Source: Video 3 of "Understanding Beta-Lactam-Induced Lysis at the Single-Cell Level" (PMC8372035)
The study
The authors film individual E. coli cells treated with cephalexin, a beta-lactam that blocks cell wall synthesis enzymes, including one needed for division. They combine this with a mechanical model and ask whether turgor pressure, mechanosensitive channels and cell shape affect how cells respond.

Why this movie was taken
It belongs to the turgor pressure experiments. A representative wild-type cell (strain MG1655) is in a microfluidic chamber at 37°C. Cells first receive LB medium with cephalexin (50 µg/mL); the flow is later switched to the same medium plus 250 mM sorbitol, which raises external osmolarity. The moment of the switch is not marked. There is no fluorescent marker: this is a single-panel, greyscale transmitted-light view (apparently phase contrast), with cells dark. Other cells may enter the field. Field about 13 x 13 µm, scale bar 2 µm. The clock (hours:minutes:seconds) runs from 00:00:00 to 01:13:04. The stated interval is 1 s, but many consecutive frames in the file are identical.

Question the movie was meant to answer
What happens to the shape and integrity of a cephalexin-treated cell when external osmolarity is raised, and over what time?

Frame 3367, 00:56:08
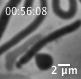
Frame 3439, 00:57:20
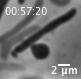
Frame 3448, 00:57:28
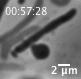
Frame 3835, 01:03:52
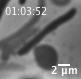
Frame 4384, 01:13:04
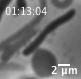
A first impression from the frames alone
Late swelling needs more membrane than the rod carries, or the bulge is flattening. Frames: after about 58.5 min the bulge widens from about 2.7 to 4.0 µm by 64 min and 4.4 µm by 69 min. It pales and does not rupture. Inference: if the bulge is a sphere, its surface grows by nearly 40 µm². A rod about 12 µm long and just under 1 µm wide has a total surface of roughly 35 µm², and it stays present. About 27 µm² would be needed in the first 5–6 min, faster than lipid synthesis at a 20-min doubling would supply to the whole cell. Either a hidden reserve is used (outer membrane, folds, internal membrane), or the bulge is not a sphere. A disc 4.4 µm wide and about 0.7 µm thick would hold the same volume as a 2.7 µm sphere, and its thinness would also explain the paling. The notes read this as water uptake and dilution; flattening would make part of that reading wrong.

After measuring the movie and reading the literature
Swelling, paling bubble on bacterium; membrane paradox unproven
In one filmed cell, the bubble on an antibiotic-treated E. coli more than doubled its visible area in about nine minutes and turned pale without visibly bursting, but the apparent membrane shortage depends on the untested assumption that the bubble is a ball, and largely disappears if it was already flat.

Untested first: no movie gives the bulge's height or labels its membrane, so neither a membrane shortage nor flattening is shown.

What is seen, in one cell of one sorbitol movie, is robust. The bulge stays near 2.7-2.9 µm until frame 3505, reaches 4.15 µm by about 63.5 min and levels off near 4.45 µm, its core paling from grey 27 to 75 against a steady background. The frame jump at 3441 comes a minute earlier. Neighbouring cells paled just before, so an outside trigger remains possible. The rod also pales, less and in step, and shortens. The reader did not use this.

If the bulge is a sphere, its own 26 µm² must be counted with the rod's 41. The net gain is then 37% in 5.4 min and 45% at the plateau, against about 21% and 36% from a 20-min doubling: a real but smaller deficit than claimed. Turning a sphere into a disc would not remove it, because a sphere has the least area for its volume.

A third geometry was missed: the bulge could have been flat, about as thick as the rod, from the start, and spread sideways. I fitted simulated phase-contrast profiles, letting rod darkness set concentration. The flat model does better in 7 of 12 fits and the sphere in 5. With 40x optics the fitted thickness stays about constant, and mixing with the rod predicts the rod's paling (0.69 against 0.71; 0.79 against 0.80 at the figure's scale). On that geometry the net gain is about 23%, close to what synthesis could give. With 100x optics at the movie's scale the flat model fails. Optics and scale are not known; the paper's Figure 2A bar disagrees with the movie's by 1.5-fold.

Elsewhere, 2 of 3 tracked objects in movies without sorbitol widened strongly and paled; the third paled but barely grew. The Movie 1 ball lost more contrast than its area gain explains, pointing to leakage there. Pads press cells, so these do not reveal height.

The paper pictures this bulge, fits bulges as spheres and models fixed reference membrane areas. I opened Figures 2, S1, S5 and S6 and found no account of the late swelling. Giant wall-less E. coli are known (PMC6463199). Swelling with dilution is the likeliest reading; the paradox may be a product of assuming a ball.

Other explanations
1. Swelling of a near-sphere with dilution, about 30%. For: the source fits spheres; sphere fits better in 5 of 12, including all 3 frames at 100x/movie scale. Against: the best-fitting sphere is already only 0.33-0.5 of the rod's concentration at frame 3505, before swelling, so rod and bulge would have to be poorly mixed while still joined. Area budget: bulge (26) plus rod (about 41) is 67 µm²; net gain about 37% by 5.4 min and 45% by the plateau, against about 21% and 36% from doubling. A deficit of about 16%, then 9%; the source model's 1.1 area ratio would cover the second but not the first.
2. Loss of membrane integrity with leakage, about 15%. For: the late bulge is ghost-grey by eye; neighbours paled minutes before; in the Movie 1 ball contrast (0.75 to 0.18) fell much more than area rose (2.4-fold), which suggests lost mass there. Against: contrast x area kept in Movie 3; gradual; rod stays dark.
3. Sphere turning into a disc at constant volume, as the reader proposed, about 5%. Against: rod dilutes, which this does not explain; fitted thickness does not fall; and a sphere has least area for its volume, so this also needs membrane (about 26 to 42 µm²).
4. Focus, flow or medium change as sole cause, about 5%. For: jump at 3441, neighbour paling. Against: size steady for a minute after the jump, then smooth growth.

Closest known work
PMC8372035 (source, opened): nearest. Same cell, pictured; spherical bulges with fixed reference membrane area. Left as new: the time course, the rod paling in step, and that the area budget hinges on geometry.
PMC6463199 (opened, passages): E. coli giant protoplasts reach 10 µm and more under wall inhibitors in isotonic medium. Same: very large wall-less E. coli. Differs: hours of culture, lysozyme-made, no attached rod, volume calculated from a sphere.
Not opened, abstracts only: PMC7582836, PMC7264237 (enlarging protoplasts, vacuoles), PMC7590531 (enlargement as membrane synthesis), PMC9603335 (L-forms in meropenem). Wong & Amir 2019, the model the source builds on, was not found and not read, so a prior area treatment there cannot be excluded.

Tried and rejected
Simulated profiles: a check had reversed contrast and was discarded; a check and fits in a check do not settle sphere against flat (7 of 12 for flat). Residuals of 0.03-0.23 in relative intensity are larger than camera noise, so no model is exact.
Dark rim as a sign of flatness: Movie 3 late profiles have at most a slight rim (about 8% at 3697), which counts against a pancake; the Movie 1 ball has a darker rim at frames 86-90, which counts for flattening there, though neighbours and a crossing rod contaminate it.
Contrast x area to separate dilution from flattening: not valid, since both spread mass M over area A. The reader's integrated phase would show leakage only.
Other movies as height controls: invalid, pads press cells too. In Movie 1 the parent cell was assigned by eye; fits at frames 66-70 and frame 79 of the other track hit wrong edges and were ignored. That ball's area, if spherical, doubled in 10 min with no dark parent visible, a larger deficit than in Movie 3.
My earlier statement that the rod diluted about 20%: replaced by 20-50% depending on optics.
Not testable here: height, membrane area, lipid synthesis, inner against outer membrane.

